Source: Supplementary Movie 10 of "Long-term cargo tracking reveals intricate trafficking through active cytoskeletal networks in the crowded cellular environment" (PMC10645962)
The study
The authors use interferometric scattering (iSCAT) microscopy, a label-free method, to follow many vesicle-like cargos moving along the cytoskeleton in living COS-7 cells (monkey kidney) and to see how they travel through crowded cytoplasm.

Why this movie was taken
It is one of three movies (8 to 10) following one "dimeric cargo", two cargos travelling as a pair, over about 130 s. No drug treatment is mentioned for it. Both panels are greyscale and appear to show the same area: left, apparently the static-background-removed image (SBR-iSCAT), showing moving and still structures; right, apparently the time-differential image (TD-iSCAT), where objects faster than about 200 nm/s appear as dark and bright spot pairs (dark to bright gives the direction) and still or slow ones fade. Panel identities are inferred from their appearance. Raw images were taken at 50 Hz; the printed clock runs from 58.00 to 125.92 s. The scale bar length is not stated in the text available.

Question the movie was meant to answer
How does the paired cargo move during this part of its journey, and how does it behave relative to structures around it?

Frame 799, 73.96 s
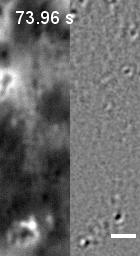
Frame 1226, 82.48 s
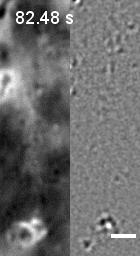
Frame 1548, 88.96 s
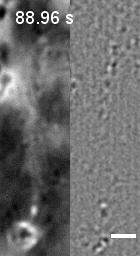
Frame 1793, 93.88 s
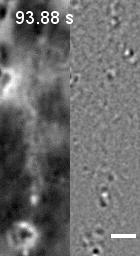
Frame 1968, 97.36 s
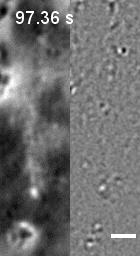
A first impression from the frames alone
The cargo parked on the ring is released just as the second cargo arrives, and it leaves in reverse. Seen: the bright body stays still on the rim from about 64 s. The other cargo steps against the flank at 79.6 to 81 s, and within about 1 to 2 s the parked body gives strong clustered differential signals, stretches and peels off, standing clear on its return path by about 86.5 s. The other cargo later slides around the ring on its original heading. Inference: arrival may trigger release, through a mechanical nudge, a tug on a shared filament, or competition for a track or tether site. This would make cargo encounters a way to restart stalled cargo as well as to block it. It is one event, so coincidence remains possible, and identities could have been exchanged while the images overlapped.

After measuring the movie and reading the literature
Stalled cargo leaves, neighbour's role not shown
A cargo pair stuck on a large round structure starts back about one second after a second cargo steps onto that structure, but the same pair had already left the same structure after a broadly similar wait with no neighbour nearby, so one event cannot show that the arrival released it.

What would be needed first: a comparison of many parked cargos with and without an arriving neighbour. It cannot be made here. There are two departures of this dimer from this ring, one with a neighbour near and one without.

A pair of cargos travelling together in a COS-7 cell stops at a large round structure, waits and goes back. The first reader noticed that it leaves just after a second cargo reaches that structure, and proposed that arrival frees it.

The sequence is seen. The parked body keeps still from about 64 to 81 s. The neighbour steps onto the ring's flank at 79.5-80.1 s; the parked body's motion signal rises at about 81.2 s, it peels off by 82.5 s and stands clear by about 86.5 s.

The cause is untested, and the available comparisons mostly weaken it. In Movie 8 the same dimer stopped at the same ring for about 22 s and backed off with no other moving cargo detected within 2.8 um just before. The second stay was 18 s by my onset or 25 s by the paper's window, so not clearly shorter. The neighbour had been about 0.7 um away since 69 s, and several earlier bursts of movement in its region brought no release; about half of all moments in the dwell follow such a burst within 1-2 s. Centres were still 0.54 um apart at onset, and the freed body moved toward the neighbour first, against a push.

Some evidence points the other way. The flank step was the closest approach (0.74 to 0.54 um) and came directly before release. The Movie 8 departure was more gradual. In Movie 9 another cargo came within about 0.3 um of the paused dimer roughly 2 s before it reversed, which the authors describe as a head-on collision. A tug through the ring is not excluded: an 18 nm shift is present, but was also present ten seconds earlier.

The paper reports this stop, turn-around and return, and Fig. 4 plots the jog and speed rise near 82 s. I found no mention of the neighbour's step at 80 s. The nearest other paper opened, PMC5482975, describes moving vesicles that pause when they meet another and shift sideways to pass. What remains new is one time coincidence.

Best explanation, inferred: spontaneous reversal of a stalled cargo, coincident with the neighbour's step (about 70%).

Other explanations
1) Arrival contributes through the ring, a shared filament or track competition: about 17%. For: step-to-release lag 1.1-1.8 s, first jog toward the neighbour, ring patch shift about 0.4 px (18 nm) at 79-81 s, Movie 9 precedent. Against: equal ring offset at 70-71.5 s without release, drift beginning near 79 s before the step, patch includes the parked body; departure without neighbour in Movie 8. 
2) Direct push: about 4%. Against: centres 0.54 um apart and first motion toward the neighbour. Image size of the bodies does not rule out unseen contact by elongated ends. 
3) Identity swap: about 7%. In this movie the two peaks stay separate, never below 0.43 um, and the released body has the faint leading companion seen after the first departure. In Movie 9 two peaks persist about 0.3 um apart on separate lanes (x 27-28 and x 34-35) through the meeting, but component exchange within the dimer cannot be excluded. 
4) Imaging artefact: about 2%; both panels show the motion. 
Not a rival on cause: the neighbour proceeds only after the other has cleared, compatible with waiting.

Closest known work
PMC10645962 (source, opened in passages): same dimer, same pause and reversal, plus an encounter-linked reversal (b); the neighbour's step at 80 s not mentioned in what I read. 
PMC5482975 (nearest other paper, opened): 26 vesicle-vesicle encounters, 21 with passive behaviour and 23 with off-axis-like motion while moving past; one pair stays passive 17.3 s then passes. Same: pausing at obstacles, sideways repositioning. Differs: the encounter stops a moving vesicle; restarting an already stalled one is not tested in the parts read. 
PMC10662051 (opened in passages): purified-motor vesicles pause and reverse without regulators, so reversal needs no neighbour; in vitro, no obstacle. 
PMC12937800, PMC7873188: abstract openings only. 
What is left as new: only the time coincidence in one event.

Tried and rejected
Tests the claim needs: (a) release rate with and without arrivals over many parked cargos - cannot be run, only 2 departures from this ring; (b) does motion start only after contact - run, came out against body contact; (c) control departure without neighbour - run, came out against necessity; (d) identity - run by peak continuity, labels not available.
Discarded or weak: ring registration shift (same offset earlier; patch overlaps parked body); automatic neighbour track lost the body at 80 s, replaced by 0.36 s averages; parked-body registration after 82.5 s invalid. Small parked-body activity at 72.8-73.4 s alongside a neighbour burst (about 0.2 px) hints at coupling but may be leakage between regions. A weak flank burst in Movie 8 at 20.0-21.4 s (maximum 14.9) was unassigned; no departure followed for about 16 s. Neighbour-path regions may include some signal from the ring or parked body. The literature query on encounter-induced restarting gave nothing relevant.

